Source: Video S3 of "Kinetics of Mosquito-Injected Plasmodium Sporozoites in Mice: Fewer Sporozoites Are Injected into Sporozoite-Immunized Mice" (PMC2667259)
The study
The authors let Anopheles mosquitoes carrying rodent malaria sporozoites bite living, anaesthetised mice, count the sporozoites left in the skin over time, and test how antibodies against sporozoites affect their delivery.

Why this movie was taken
It is a control. The mouse received, intravenously one day earlier, a monoclonal antibody (3D11) against the circumsporozoite (CS) protein of Plasmodium berghei, conjugated to the green dye FITC. The mosquitoes have no salivary gland infection, so their saliva contains neither sporozoites nor sporozoite antigen. The ear pinna is filmed during probing by intravital widefield fluorescence microscopy (10x objective, dual green/red filter). Green reports the FITC-antibody, which also gives a diffuse background in the tissue; the probing proboscis appears orange by autofluorescence. Single view. White arrows were added by the authors. Related movies use long exposures of about 1 s per frame; the frame interval and total duration of this movie are not stated. Scale bar 100 µm.

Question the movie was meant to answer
What, if anything, appears in the tissue or in the green signal around the proboscis when an uninfected mosquito probes skin containing this antibody?

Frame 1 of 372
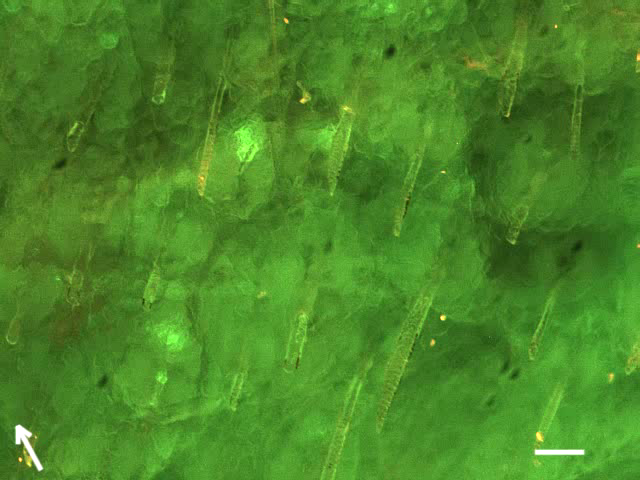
The system is living mouse ear skin, a thin epidermis over dermis threaded with capillaries, that is meeting a mosquito's mouthparts. The mosquito normally pushes a bundle of fine stylets into the dermis, sweeps it around in search of blood, and ejects saliva as it probes; in an infected mosquito, sporozoites would leave with that saliva. The 3D11 antibody was given a day earlier, and IgG is known to leak slowly from plasma into interstitial fluid. The diffuse FITC signal across the tissue fits that, although skin autofluorescence probably adds to it and no single vessel stands out as brighter. Antibody should therefore already be waiting where saliva will land, but this mosquito brings no CS protein for it to bind. The experiment asks whether stylets and saliva alone can concentrate or displace the antibody signal.

Probing may already have begun. A diffuse brownish patch lies roughly 200 µm from the tip of the authors' arrow, with the tint expected of mouthparts lying out of focus, though no shaft or tip is resolved. Hair shafts lie in parallel, and a few brighter patches near them are probably sebaceous glands or other autofluorescent skin structures rather than bound antibody. The small orange specks, including those beside the arrow, are more likely surface debris or autofluorescent granules. These pre-existing bright spots are the baseline for judging anything new.

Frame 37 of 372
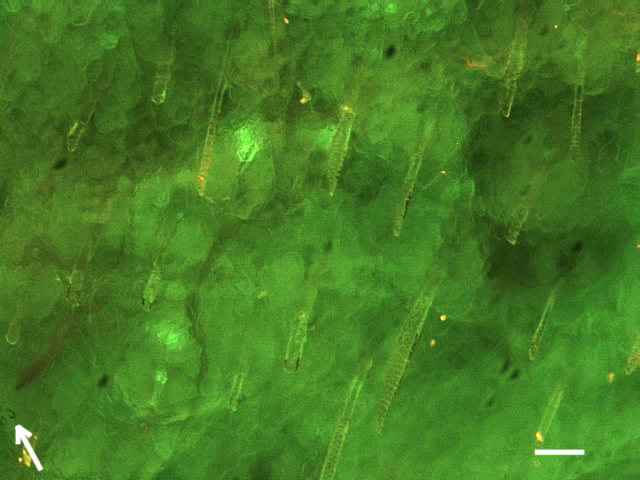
The mosquito is now probing: it pushes its mouthparts obliquely through the skin toward the spot marked by the authors' arrow, then draws them partly back. The brownish patch seen at the start comes into focus as a dusky reddish-brown stylet bundle that lengthens by about 150 µm, until its dark tip nearly reaches the arrow in frames 14 to 19. By frame 26 the tip has drawn back some 70–90 µm and the shaft fades, probably as it also shifts in depth. This thrust and partial withdrawal fits a search for blood.

Where the tip had been, the tissue keeps a cluster of tiny dark marks after it retreats. These may be saliva droplets displacing fluorescent interstitial fluid: in other intravital work, bubbles thought to be saliva surround the tip as it moves through avascular skin (PMC3521732). Trapped air, a little blood or torn tissue would also look dark. The FITC-antibody signal does not brighten along the shaft or around these marks, as expected if nothing ejected carries CS protein.

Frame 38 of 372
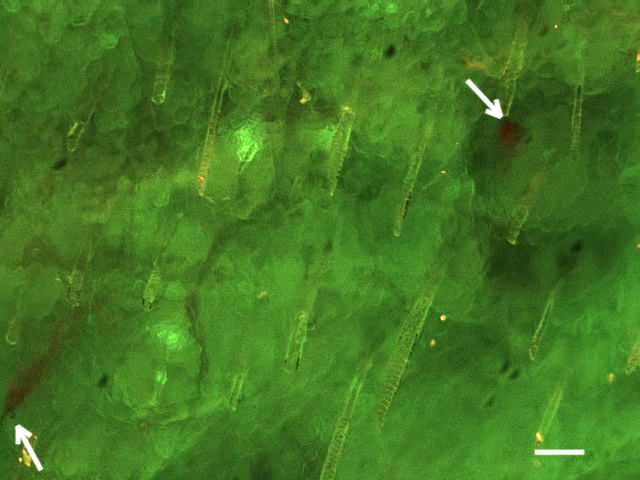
A second set of mouthparts has probably entered the field, while the first pushes forward again. Near the tip of a hair, beside the newly added arrow, a blunt reddish-brown patch appears between one image and the next. It has the same tint as the first shaft and fades away from the arrow, which fits a stylet bundle rising steeply into focus. Fresh blood is less likely, since haemoglobin should mostly darken the tissue. The two sites are about 1.1 mm apart and occupied at once, so they probably belong to two mosquitoes rather than one bundle sweeping across.

Meanwhile the first bundle re-advances roughly 60–70 µm along its old track, its tip returning to the dark marks. This repeated thrusting supports a continuing search for blood.

The FITC-antibody signal does not brighten at either tip. The tissue around the new site was already darker than its surroundings before the mouthparts appeared, so that darkness is not evidence that saliva displaced antibody.

Far from both tips, the tissue at the lower edge of the field also darkens in this step. Blood spreading in from beyond the view is possible, but no source is visible.

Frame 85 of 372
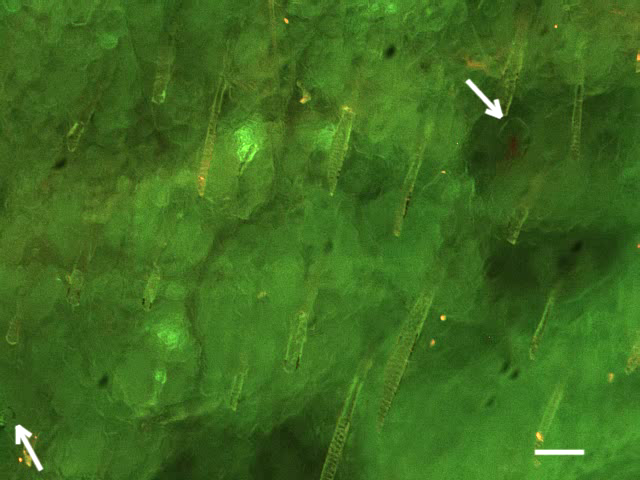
The first mosquito has pulled its stylets out of this plane after one more thrust. The tip slips back about 30 µm by frame 44, pushes to and just past the dark marks in frames 50 to 61, and is gone from frame 62 onward. This supports repeated probing of one track, though I cannot tell whether the mosquito left the skin or only went deeper.

The second bundle is still engaged, but its blunt patch shifts roughly 20–25 µm away from the arrow by about frame 56 and shrinks to a thin streak, probably as the stylets change angle or depth. Small dark flecks appear beside it, and from about frame 74 a thin curved edge forms near the arrow. It could be the border of a saliva droplet or air, or stretched tissue.

Between the sites a faint winding band, probably a dermal vessel or a shallow fold, darkens clearly by frame 60. The tissue at the lower edge darkens much more, to about half its former brightness relative to tissue elsewhere, starting while the first bundle is still probing. The hairs neither shift nor blur, so blood spreading in the skin is a better guess than movement or focus, although its source lies out of view.

The FITC-antibody does not accumulate along either track.

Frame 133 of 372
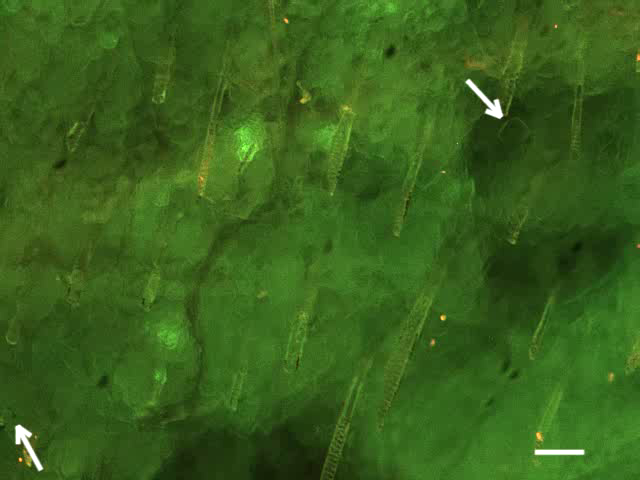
Both mosquitoes have now taken their stylets out of view, and the tissue between the probing sites partly recovers. The second bundle fades to a faint smudge at frames 86 to 92 and is gone by 98, through withdrawal or deeper insertion. Its curved edge stays beside the arrow as a fuller arch, so whatever it outlines, saliva, air or stretched tissue, outlasts the stylets. The tissue within it also stays slightly dimmer than before the bundle arrived, which fits fluid displacing antibody but is a weak difference.

The winding band, which had darkened while both mosquitoes probed, pales slightly by about frame 96 and then holds, its width still about 27 µm. Its course and width suit a dermal vessel, in which haemoglobin would absorb the light and outweigh FITC-antibody in plasma. A partial reversal once the stylets leave could mean less blood in the vessel, or the release of a skin crease pressed in by probing.

The lower-edge shadow deepens only a little more. The tissue far from every site dims too, which suggests bleaching or weaker illumination rather than local antibody loss.

The FITC-antibody still gathers at neither site.

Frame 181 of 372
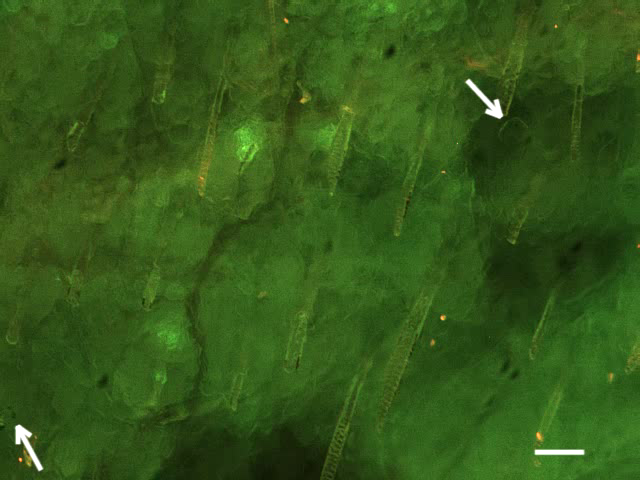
The skin is in a quiet phase: neither mosquito's stylets return to view, and the FITC-antibody gathers at neither vacated site. The curved edge beside the second site persists with little change. A fluid droplet might be expected to spread or be absorbed, so this stability slightly favours trapped air or a deformed tissue surface, though the unknown frame interval makes that weak evidence.

The winding dark band between the sites keeps its course and width but begins to darken again along most of its length. A fainter oblique dark streak also becomes easier to see in the tissue on the far side of the field. Slow filling of dermal vessels could do this, now with no stylets in view to press on the skin, but I see no moving blood cells, and shallow skin folds remain possible. The lower-edge shadow levels off. Hairs stay sharp and in place while tissue far from the probing sites dims, so gradual bleaching of FITC and autofluorescence probably contributes, rather than large-scale skin movement.

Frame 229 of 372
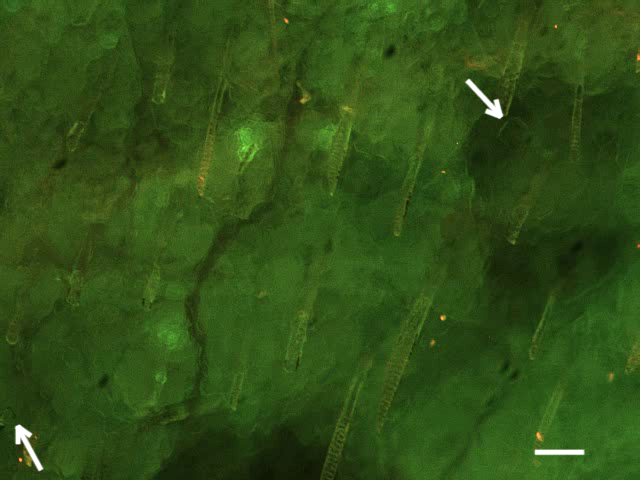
The skin's blood vessels are probably filling over a wide area. The winding band keeps darkening along almost its whole length, the oblique streak on the far side sharpens into a thin line, and faint branching dark lines emerge in tissue that had looked even. Several separate tracks deepening together, while the hairs stay in place, favours blood-filled vessels over the skin folds I had kept open. The band's width hardly changes, however, so marked dilation is not shown; more red cells in the same lumen would also darken it. Haemoglobin would absorb both excitation light and FITC emission, so vessels can look dark despite antibody in the plasma. Mosquito saliva contains vasodilators (PMC6399984) and could contribute, but so could warming, anaesthesia or slowed drainage; no moving cells reveal flow.

About 200 µm from the second site, a faint brownish patch emerges by about frame 218. It may be a small pool of blood or deeper, out-of-focus mouthparts, though compression blurs its border.

The curved edge partly fades only at the end. FITC-antibody still does not accumulate at either site.

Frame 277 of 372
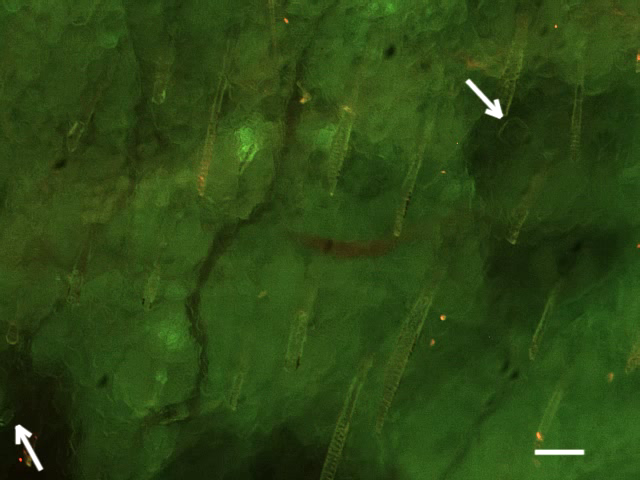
A mosquito is searching the dermis between the two marked sites, trying different headings from one entry. Its stylet bundle appears as a reddish shaft by frame 254, pushes about 110 µm further by 260, is out of view by 266, and by 272 has re-entered along another heading, bowed into an arc. Anopheles stylet tips bend markedly as they probe in other intravital work (PMC3521732), and this bowing fits that. The shaft emerges near the earlier brownish patch, which was therefore probably deeper mouthparts rather than blood.

Around the first site, the tissue darkens abruptly from about frame 236: next to the arrow its relative brightness halves by 246, then falls more slowly as the dark area spreads, until it is nearly black well beyond the arrow. Hairs hold position, and the light that remains is redder, so blood leaking from a torn vessel is probable, its haemoglobin absorbing the FITC light. Unseen stylets, fluid displacing antibody or local tissue lifting could look similar. The older lower-edge shadow might have the same cause.

The curved edge at the second site now looks more like a ring, as a droplet or bubble would. FITC-antibody does not brighten along the new shaft.

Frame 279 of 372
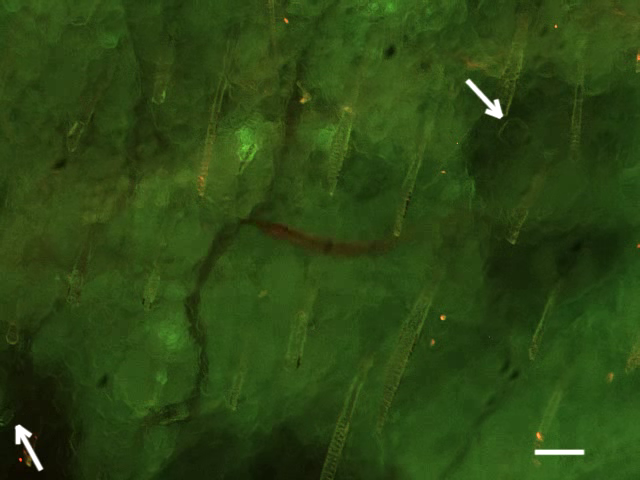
The mosquito drives its stylets as far as the winding dark band, probably a dermal vessel. Between one image and the next, at frames 277 to 278, the front of the bowed shaft extends roughly 80–95 µm, tapering to a dark tip that meets the band, while the rear of the shaft barely moves. Frame 279 repeats the same image, so it cannot show whether the tip pauses there. A search that reaches a vessel may end in feeding: in other intravital work, Anopheles either follow the lumen with the stylets or pierce the vessel crosswise (PMC3521732).

At the contact, the short upper segment of the band turns paler, as if the stylets cover or compress it; the narrow waist where the tip lands was already there before contact. The local paling fits a compressible vessel, but a fold could be flattened or masked too. Widefield imaging cannot tell whether the tip lies inside, above or below the band, and I see no blood moving up the shaft.

The FITC-antibody gathers neither at the tip nor along the shaft, as expected for saliva without CS protein.

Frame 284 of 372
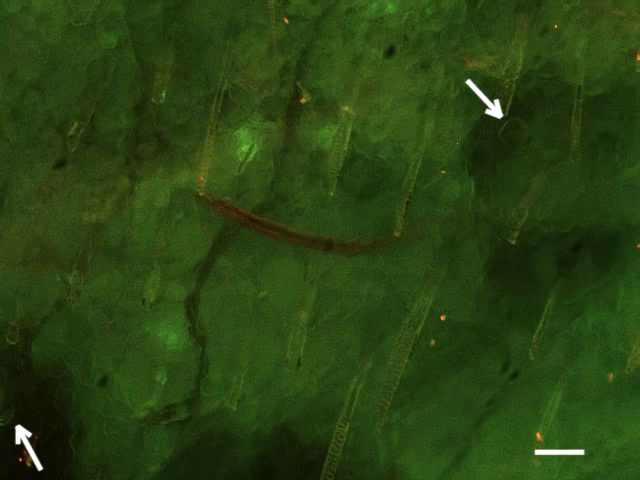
The mosquito has driven its stylets past the winding vessel instead of settling in it, so the search continues. The tip now lies roughly 110 µm beyond the earlier contact, near the end of a hair, and the shaft crosses the dark band, which continues on both sides. This is the very next image after the contact, and the step is about as long as the one before, so the bundle probably slid on without a long stop. The stylets probably passed above or beside the vessel, although a brief entry cannot be excluded.

The rear of the shaft and a small dark mark across it stay in place while the front advances. This suggests that the bundle slides lengthwise through the dermis, with the mark belonging to overlying tissue, though part of the apparent extension could be a buried tip rising into focus. The band pales beside the crossing, probably from compression, displacement or masking. The shaft looks darker along its middle, but that does not establish blood uptake.

The FITC-antibody still does not gather along the shaft or at its new tip.

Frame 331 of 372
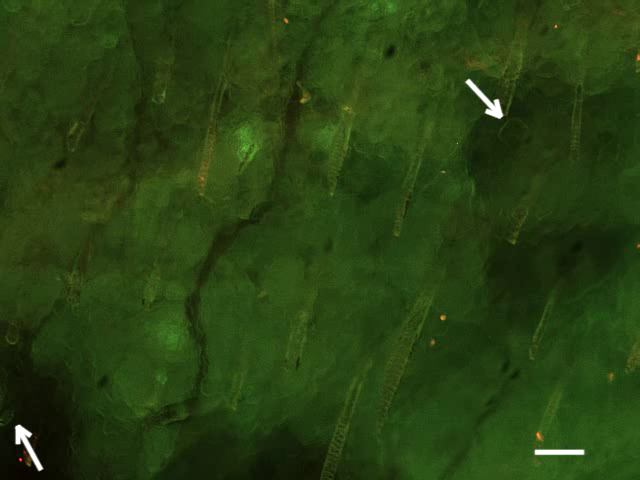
The mosquito makes its longest thrust yet, abandons the track, and tries another heading from the same entry. Its stylet tip slides roughly 240 µm further through the dermis by frame 296, well beyond the vessel, in steps of a little over 100 µm per new image, while the rear follows the same curve. Fine lines run lengthwise along the shaft, as expected of a bundle of stylets. By the next image, at 302, only a faint remnant is left, so withdrawal is faster than advance, although some of the fading could be the bundle going deeper. At 308 a shorter shaft with a dark tip points along a different heading, short of the vessel; it has almost gone by 314 and is out of view by 326. This fan of thrusts fits a mosquito still searching rather than feeding.

The winding vessel then reappears as an unbroken dark band across the former crossing. This supports compression or masking by the stylets, and no dark pool spreads along the track, so I see no sign of rupture here. The small mark once seen across the shaft remains, confirming that it belongs to the tissue.

A few fine edges trace the vacated path, perhaps disturbed tissue or fluid. The FITC-antibody leaves no bright trail, consistent with saliva lacking CS protein.

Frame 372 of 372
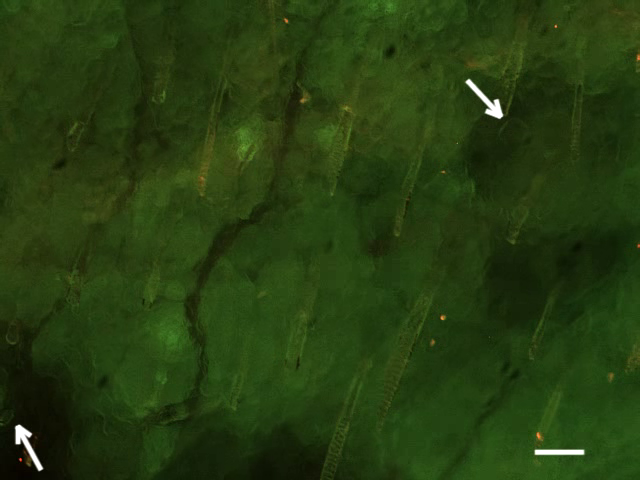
A mosquito's mouthparts are probably returning to the dermis between the two marked sites. Just below a hair tip, beside the entry of the previous thrusts, a dusky patch is visible from about frame 338, darkens gradually, and turns reddish-brown by 368. An earlier patch like this preceded a stylet bundle, so a deeper tip rising toward focus is likely. No shaft is resolved, though, and a little blood from a small torn vessel would look similar.

The ring at the second site fades to a faint arc, and the fine edges along the vacated track soften. Fluid being absorbed or tissue relaxing would fit, which weakens my preference for trapped air there. The winding vessel stays dark and continuous, and the light left in it is redder than in the tissue beside it, as haemoglobin would leave it. The stylets' passage therefore left no visible lasting damage to it.

To the end, the FITC-antibody forms no bright deposit or trail around the proboscis. Probing and saliva without CS protein are therefore not enough to concentrate it visibly in this mouse, although one widefield view could miss weak or deep signal.

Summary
Mosquitoes probe the dermis of a living ear with flexible stylets, normally releasing saliva as they search for blood. Here circulating FITC-3D11 has probably leaked into the interstitium, but saliva brings no CS protein to bind. No clock is shown, and a new image comes only about every six frames, so frame numbers give order, not speed. One stylet bundle, probably already present out of focus at the start, thrusts and retracts along one track and is gone at 62. A second, probably from another mosquito, is visible from 38 to about 92. During this probing a winding dark band, probably a dermal vessel, darkens, and a shadow spreads in from the lower edge. The band pales slightly once the stylets leave, then darkens again from about 150 without clearly widening, and fainter branches emerge. The tissue around the first site darkens abruptly from about 236, probably with leaked blood. From 254 a bundle searches between the sites on successive headings: it meets the vessel at 278, passes it by 284, slides about 240 µm further by 296, withdraws by 302, and thrusts briefly along another heading at 308. The vessel remains continuous. A dusky patch from about 338 suggests mouthparts returning. The tissue signal dims throughout, even far from the probing sites, probably mainly from bleaching or weaker illumination, with local absorption by blood.

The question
No bright FITC-antibody deposit, halo or trail appears around the mouthparts. This holds at both marked sites, during probing and after the stylets leave, and along the bowed shaft during thrust and withdrawal (277–331). What does appear is dark marks, a curved edge or ring near the second site, and dark vessel-like bands and patches, all plausibly fluid, air or blood. Probing by uninfected mosquitoes was therefore not enough to concentrate the antibody visibly. In the companion movie with P. berghei-infected mosquitoes, new bright patches do form in the probed skin, so such deposits can be seen by this method. The movie answers this clearly for bright deposits in this field, but only partly overall: saliva release is not directly seen, dimming could hide weak signal, and the infected comparison is another mouse with different image contrast.

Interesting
1. The winding band darkens while both bundles probe (to about 60), partly recovers as they leave, then darkens again with no stylets in view (about 150–250). Pressure from probing could explain the first phase, and vessel filling the second. Salivary vasodilators might act at a distance, though warming, anaesthesia or impeded drainage could also do this. Vessel filling is moderately likely; a salivary cause is uncertain. Compare with unprobed ears and sterile needle pricks, using a far-red plasma tracer and labelled red cells.

2. The stylets cross the vessel without settling there, and the band looks intact afterwards (278–331). Contact alone may not trigger feeding, or the bundle may have passed at another depth. Missing the lumen is fairly likely; the reason is unknown. Two-photon imaging of labelled vessels would give tip depth.

3. The darkness around the first site begins long after the stylets left view: it is absent at 234, sets in from about 236, and remains at 372. The lower-edge shadow instead began while they were probing. Delayed bleeding, perhaps sustained by salivary anticoagulants, is plausible, but tissue lifting or unseen deeper probing could mimic it. Labelled red cells, and mosquitoes unable to salivate, would test this.

